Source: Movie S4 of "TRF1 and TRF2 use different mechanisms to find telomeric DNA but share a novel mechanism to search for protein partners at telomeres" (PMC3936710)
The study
The authors attach quantum dots to purified human TRF1 and TRF2 and film single labelled particles on DNA stretched between beads ("DNA tightropes"), to ask how these proteins locate TTAGGG repeats. No cells are involved.

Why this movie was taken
It films TRF2 on ligated T270 DNA, made of 5.4 kb units joined end to end, so that stretches of 270 TTAGGG repeats alternate with nontelomeric spacers. Ionic strength is 125 mM, with no buffer flow during filming. Red (655 nm) and green (565 nm) dots both label TRF2; colour only helps tell particles apart. The DNA is not stained. Left: the live image, with DNA running vertically. Right: a kymograph (position vertical, time horizontal) that fills in as the movie plays. Real time 1 min 16 s. Scale bar (green vertical bar) 1 µm.

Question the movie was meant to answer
Where on this DNA do TRF2 particles sit, and does each one move along it, how far and how fast?

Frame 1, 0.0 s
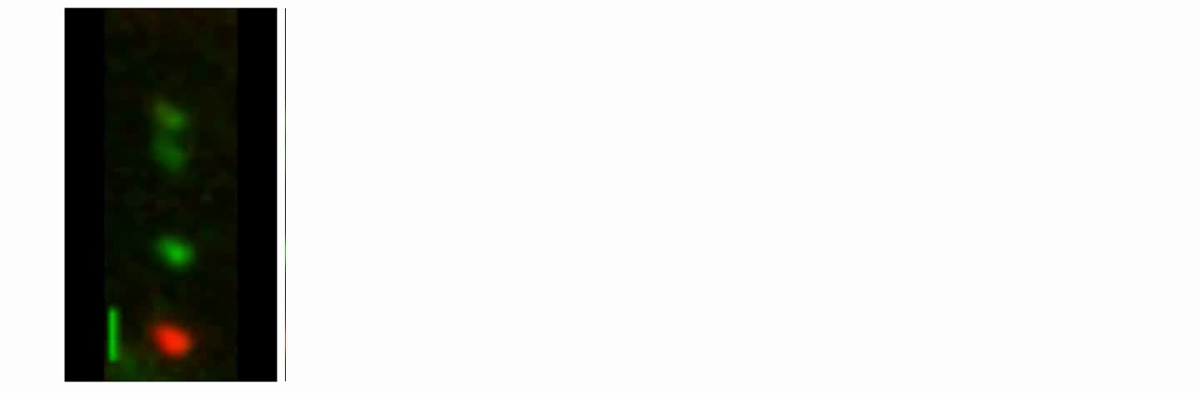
TRF2 is a shelterin protein that protects chromosome ends. It works as a homodimer, joined through its TRFH domains, and each subunit has a Myb-type domain that recognises duplex TTAGGG repeats, while its basic N-terminal region adds contacts that do not depend on sequence (PMC10838314). A protein like this could reach its repeats by binding anywhere and sliding, driven only by thermal motion, or by landing on them directly from solution. The DNA here lets the two be compared: each 5.4 kb unit (about 1.8 µm at full extension) carries roughly 1.6 kb of repeats (about 0.55 µm) and a longer nontelomeric spacer. Tightropes of this kind are usually held at about 90% of full length (PMC5777247), which would make a unit about 1.65 µm and a tract about 0.5 µm. Without flow, any displacement should be mostly diffusive.

At the start, four TRF2 particles appear to be bound along one unstained DNA, three with 565 nm dots and one with a 655 nm dot. The lower three sit about 1.7–1.9 µm apart, close to one unit, as expected if they occupy equivalent sites, probably repeat tracts. The upper two are only about 0.65 µm apart, so they may share or flank one tract, or one may be on spacer. Spacing alone cannot settle this, and dot number does not give protein copy number. The kymograph has barely begun, so mobility is still unknown.

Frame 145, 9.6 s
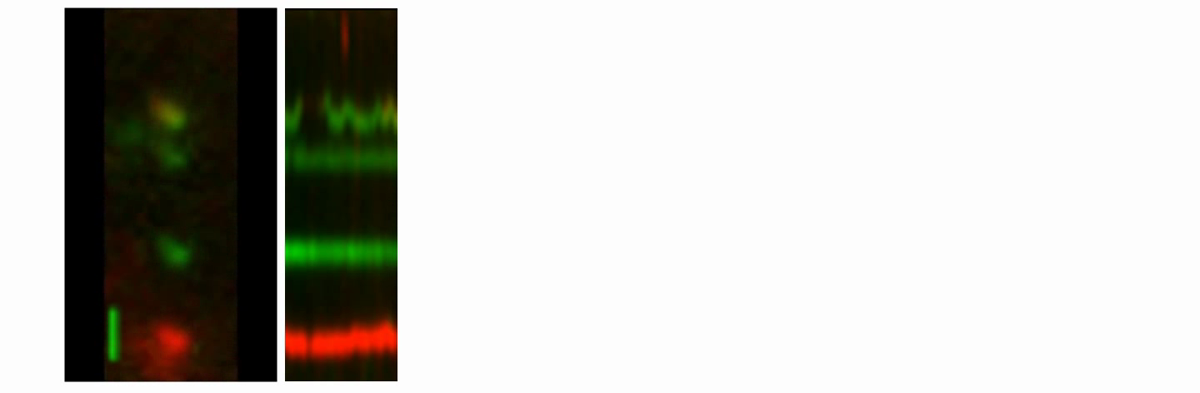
The TRF2 particles now separate by behaviour. The uppermost moves back and forth along the DNA within roughly 0.4–0.5 µm, reversing repeatedly within a second or so, while its neighbour and the next particle down hold position. Such reversals without flow suggest one-dimensional diffusion, and because the neighbours stay still, DNA or stage motion is an unlikely cause. Its range is close to the length of one repeat tract, so TRF2 may be sliding within TTAGGG sequence, though a short spacer excursion cannot be excluded. The two fixed particles are probably held more tightly, perhaps on repeats or by more protein per dot. The lowest particle shifts only slightly, by about 0.2 µm.

The 565 nm signal of the mobile particle disappears for about 2 s and returns about 1 µm from its neighbour. A faint 655 nm signal, present on it from the start, stays on the DNA at that same distance throughout the gap, so this was almost certainly dot blinking rather than unbinding. The 655 nm signal then brightens from about 8.3 s, so the particle probably carries both dots, or two TRF2 particles travel together. The brief 655 nm streak higher up is broad and out of focus, probably a particle passing in solution.

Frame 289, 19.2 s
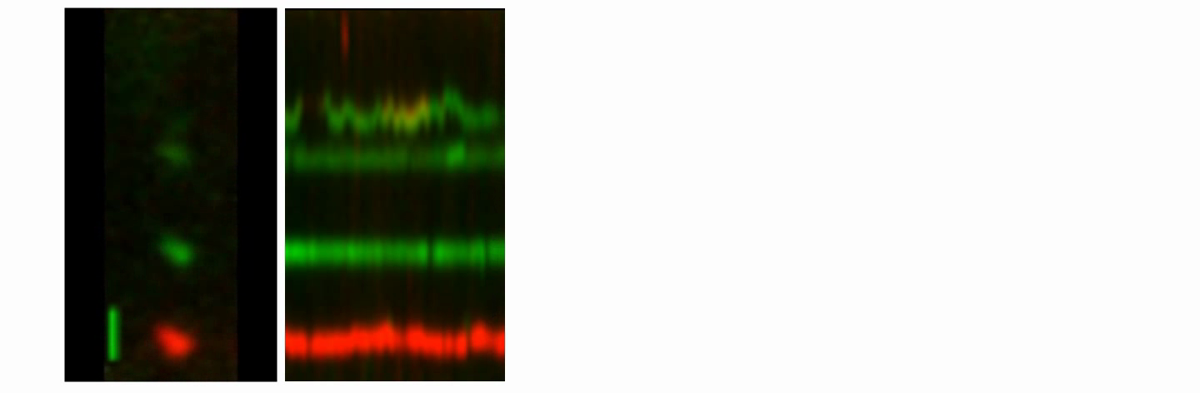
The mobile TRF2 particle keeps diffusing on the DNA without settling. Its 655 and 565 nm signals follow the same zigzags from about 8.5 to 12.5 s, so the two dots probably ride on one particle, either a doubly labelled dimer or TRF2 molecules moving together. The 655 signal then goes dark, apart from one flash near 13.6 s, while the 565 signal continues. The particle makes its farthest excursion near 14 s, about 1.2 µm from its neighbour, and returns over about 2 s. The total range is still roughly 0.5–0.6 µm, about one repeat tract, which fits sliding confined to TTAGGG sequence but does not prove it. Its signal flickers from about 18 s and is almost gone at 19.2 s; given the earlier blink, dissociation cannot be assumed.

The adjacent particle brightens from about 14 to 15.7 s, and its combined signal shifts by just under 0.1 µm toward the mobile particle before returning. A second dot switching on at the same site should not shift it, so a brief arrival of another TRF2 is slightly favoured. The next one stays fixed despite short blinks, while the lowest shifts back by only 0.1–0.2 µm, showing restricted mobility.

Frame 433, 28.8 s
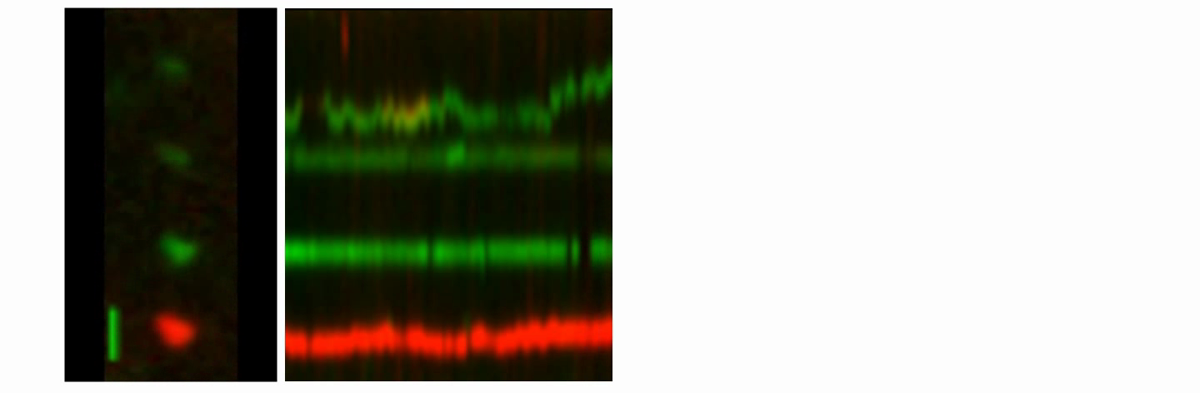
The mobile TRF2 particle now leaves the stretch it had explored. After flickering until about 21 s, it continues at the same place, so the earlier loss was most likely blinking rather than dissociation. From about 23.3 s it moves away from its neighbour by roughly 0.5 µm in under a second, then continues more slowly with small reversals, ending nearly 1 µm from where it began the move. Its total range now reaches about 1 µm, about twice one repeat tract, so my earlier suggestion of sliding confined to TTAGGG sequence looks unlikely: it has probably crossed nontelomeric spacer.

It is now about 1.7 µm from its neighbour, near one unit. If that neighbour sits on repeats, the mobile particle may be reaching the next tract, having started in spacer or at a tract edge. Weak 655 nm signal appears on the neighbour at about 21–25 s, the first hint that this site carries or receives a second dot. The mobile particle blinks near 26 s and both fixed particles at about 26–27 s; all three return at their sites. The lowest creeps about 0.2 µm the same way, but the still particles between them argue against drift.

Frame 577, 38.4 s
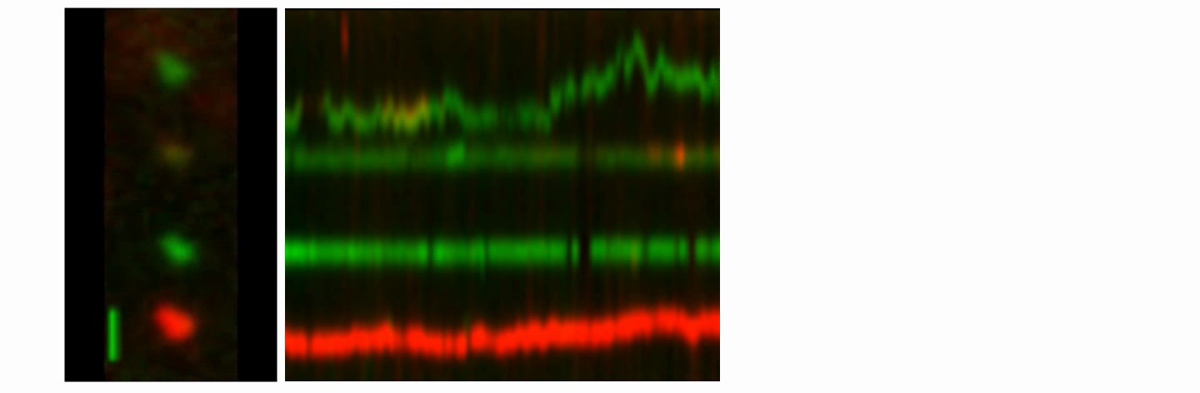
The mobile TRF2 particle makes its longest excursion yet, then partly reverses, as expected for thermally driven sliding rather than directed transport. It reaches about 2.1–2.3 µm from its neighbour twice, near 29.6 and 31 s, dropping to about 1.6–1.8 µm between. It then falls back by roughly 0.7 µm within about a second and rebounds. From about 33.5 s it wanders only 0.3–0.4 µm, ending about 1.5–1.6 µm from that neighbour. Its total range is now about 1.6 µm, three times a repeat tract. Incomplete extension would only make a tract shorter, so it must have crossed spacer; and because the range also exceeds one spacer (about 1.3 µm at most), it should have passed over repeats too. The quieter phase could mean slower diffusion on repeats, but a few seconds cannot separate that from chance.

The neighbour stays fixed while 655 nm signal becomes clear on it from about 32 s, spikes for about half a second near 35 s and continues unevenly. This is probably a blinking second dot, though brief visits by free TRF2 remain possible: near 30.7 s a 655 nm dot coincides with the other fixed particle for well under half a second. That particle blinks but holds its site. The lowest creeps slightly farther, dips back by about 0.15 µm near 36 s and recovers, bringing its total to about 0.4–0.5 µm: restricted, but not immobile.

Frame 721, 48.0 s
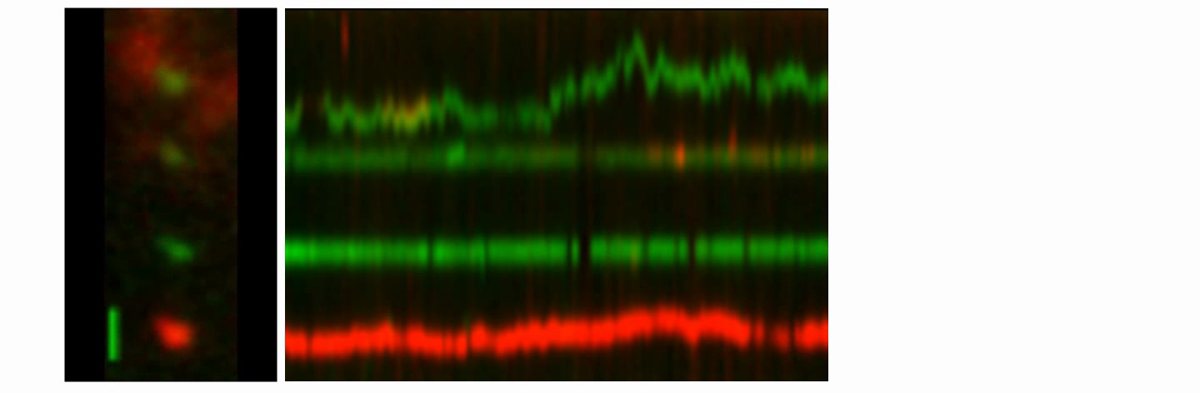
The mobile TRF2 particle keeps diffusing but stays in the new region instead of returning to its starting stretch. It moves out to about 1.8 µm from its neighbour near 40 s, drops back by roughly 0.4–0.5 µm in about two seconds, then makes smaller reversals, ending near 1.4–1.5 µm. Since about 33.5 s it has stayed within roughly 0.5 µm, close to one repeat tract. This modestly strengthens the idea that it reached another tract and is held there weakly, although unbiased diffusion could linger this long by chance. It blinks near 41.5 s and resumes nearby, so it probably stayed bound.

The neighbour remains fixed while 655 nm signal recurs on it at about 41–43 s and near 46 s, which favours a blinking second dot. The brief 655 nm streak beside it near 39.5 s is as sharp as the bound particles, lies on the line of the DNA and moves 0.1–0.2 µm in one sampling step, so it is probably a free TRF2 touching the DNA for a fraction of a second. The lowest particle moves back by about 0.3 µm by 44 s, then partly recovers, and dims intermittently at 41–46 s; this reversal fits restricted diffusion better than steady creep.

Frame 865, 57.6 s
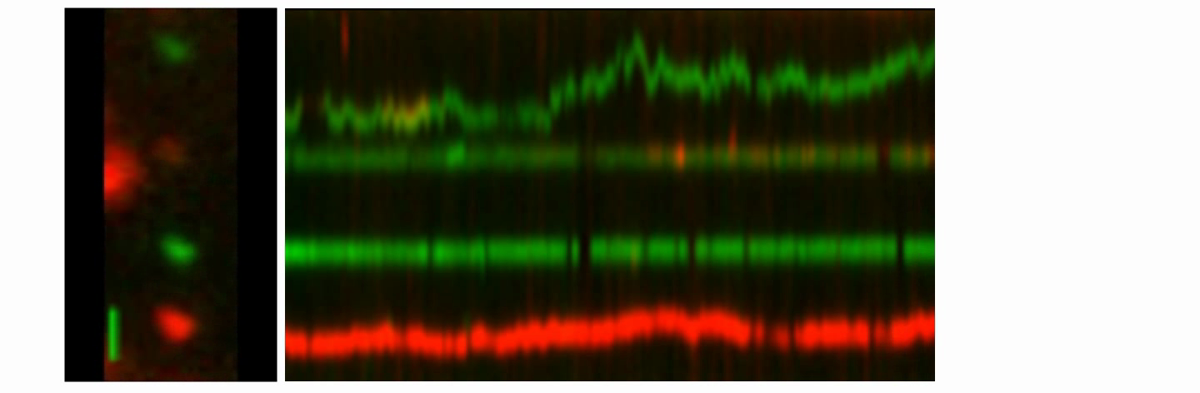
The mobile TRF2 particle leaves the region where it had lingered, which weakens my suggestion that a second repeat tract was holding it. After turning about 1.35 µm from its neighbour near 49–50 s, it moves outward to roughly 2 µm by 55.7 s, slips back briefly by about 0.1–0.2 µm and is near 2 µm again at 57.6 s, not far short of its farthest point near 31 s. Its range since about 33.5 s is now about 0.7 µm, longer than one tract at any extension of the DNA. This run is slow, about 0.1 µm/s, and has only small reversals, but TRF2 has no motor and unbiased diffusion can produce such a run by chance.

The neighbour loses its 565 nm signal for about 1 s near 53 s while faint 655 nm signal remains there, recovers in place, and loses it again from about 57.3 s with the 655 nm signal still on. This further supports two independently blinking dots at one fixed site. The diffuse 655 nm particle beside it at 56–57.6 s lies off the DNA, probably free TRF2. The next particle blinks near 54–55 s without moving, and the lowest shifts only about 0.2 µm.

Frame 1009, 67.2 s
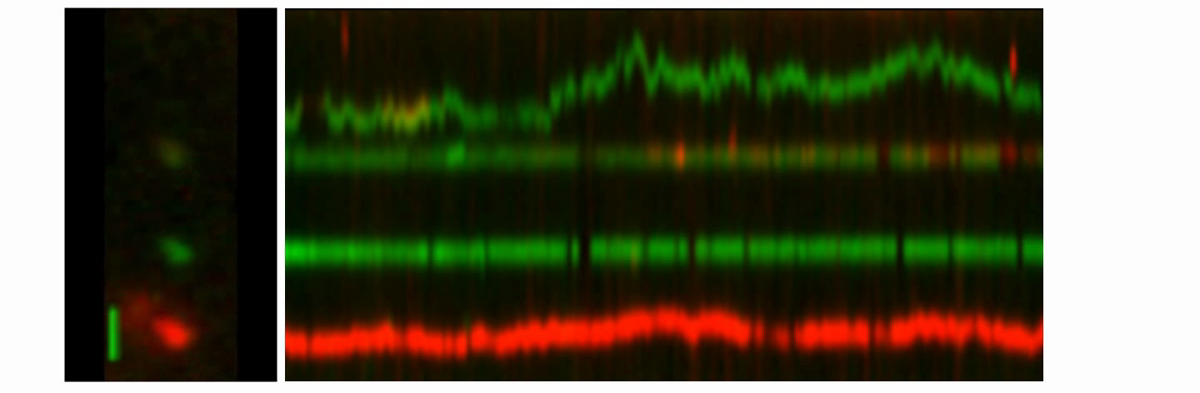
The mobile TRF2 particle reverses its slow outward run and slides back toward its neighbour, as expected for unbiased diffusion. It turns about 2 µm from that neighbour near 58 s and moves inward about 0.9 µm, ending near 1.1–1.2 µm, at the edge of its starting stretch. On the way it crosses the region where it lingered between 33 and 50 s without a long pause, further weakening the idea that a repeat tract held it there. The particle probably crosses spacer and repeats in both directions while bound. It blinks near 63.6 s and resumes nearby; its loss at 67.2 s is too brief to call dissociation. The 655 nm spot beyond it near 64.5–64.8 s is sharp, lies on the line of the DNA and barely moves before vanishing, so it is probably a TRF2 that bound there for less than half a second.

The neighbour is without its 565 nm signal for most of 57.3–59 s and again from 63.6 s for about 3 s, while 655 nm signal persists, again without moving. The next particle blinks in place near 59 and 65 s. The lowest shifts back about 0.3 µm; with fixed particles between them, its movement and the mobile particle's are unlikely to be drift.

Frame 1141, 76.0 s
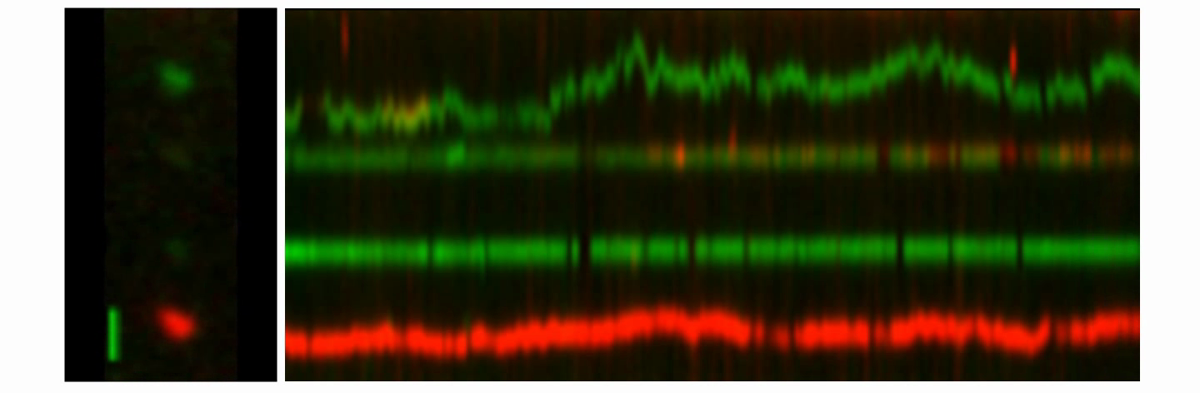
The mobile TRF2 particle is still diffusing on the DNA, with no sign of capture. It turns about 1.1 µm from its neighbour and stays within roughly 0.3 µm until about 71 s, blinking briefly. It then slides outward by 0.5–0.6 µm in about 2 s, holds near 1.8 µm until about 74.5 s and ends about 1.5 µm away. It has now crossed the middle stretch repeatedly in both directions without obvious slowing, though the repeats are not mapped. Its displacements over ten-second intervals suggest a diffusion coefficient of very roughly 0.01 µm²/s. Its return after every dark interval suggests one binding event lasting the whole movie.

The neighbour keeps its site while its two dot signals flicker independently, and the next particle also stays put. Stable telomeric binding probably explains this, but the DNA is unmapped, and tight binding elsewhere or clustered protein remains possible. The lowest particle dims near 68 s, then resumes and by the end has shifted back by about 0.3 µm, consistent with restricted diffusion. Three behaviours of TRF2 thus coexist here: long-range, confined and immobile.

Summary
TRF2 dimers can find TTAGGG repeats by binding DNA and sliding on it thermally, without a motor. Four bound TRF2 particles show three behaviours. The uppermost starts about 0.65 µm from its neighbour and zigzags within 0.5–0.6 µm until about 23 s. It then slides away, reaches 2.1–2.3 µm from that neighbour near 30–31 s, stays mostly 1.3–1.8 µm away until about 50 s, goes out again to about 2 µm near 58 s, returns to about 1.15 µm by 67 s and ends about 1.5 µm away. It reappears after every dark interval, and during the first one its faint 655 nm signal stays on the DNA, so it probably stayed bound throughout. The two middle particles keep their sites to within about 0.1 µm for 76 s, apart from blinking. The lowest wanders within about 0.5 µm, reversing several times. Because the middle particles stay still, drift does not explain these movements. The reversals without flow, and the lack of any lasting direction, fit one-dimensional diffusion.

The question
The movie answers this partly. Movement is clear: the kymograph at 76.0 s shows one particle exploring about 1.6 µm at very roughly 0.01 µm²/s, one confined to about 0.5 µm (roughly 0.001–0.002 µm²/s), and two immobile. The 38.4 and 57.6 s frames show the long excursions. Location is less clear. At 0.0 s the lower three particles lie 1.7–1.9 µm apart, close to one unit, which suggests equivalent sites, probably repeat tracts. The mobile range is about three tract lengths and also longer than one spacer, and incomplete extension would only shorten both, so that particle must have moved over spacer and repeats. But the repeats are not marked, and four particles are few. The movie cannot show whether TRF2 slows on repeats.

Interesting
First, 655 nm signal on the particle next to the mobile one is faint at about 21–25 s, becomes obvious from about 32 s, then recurs, and persists while the 565 nm signal is dark. I favoured a blinking second dot, but a late-arriving TRF2 joining a bound one is possible, since sharp 655 nm spots touch the DNA for under half a second near 30.7, 39.5 and 64.6 s. Confidence is low to moderate; flushing out free protein or using non-blinking dyes would test it.

Second, the mobile particle carries 655 nm signal faintly from the start and strongly at about 8.5–12.5 s, yet after about 14 s only the 565 nm signal follows its path. A second TRF2 may have slid with it and left, or its dot went dark. I cannot tell which; single-dye labels and photobleaching-step counts could.

Third, the lowest particle's range is close to one repeat tract, about 0.5 µm, so the tract edges might confine it. However, its slow shifts parallel the mobile particle's, outward at about 23–33, 50–58 and 67–75 s and back between, with a correlation of about 0.75. Random walks often look correlated; randomised versions of its track match this in only about 3% of cases, and I noticed the pattern before testing it. Chance therefore remains possible but cannot be assumed. Simple drift is excluded by the still particles between them, and the spacing of those two changes too little for DNA stretching to be an easy explanation. Marking the repeats and cross-correlating many tracks would test both ideas.

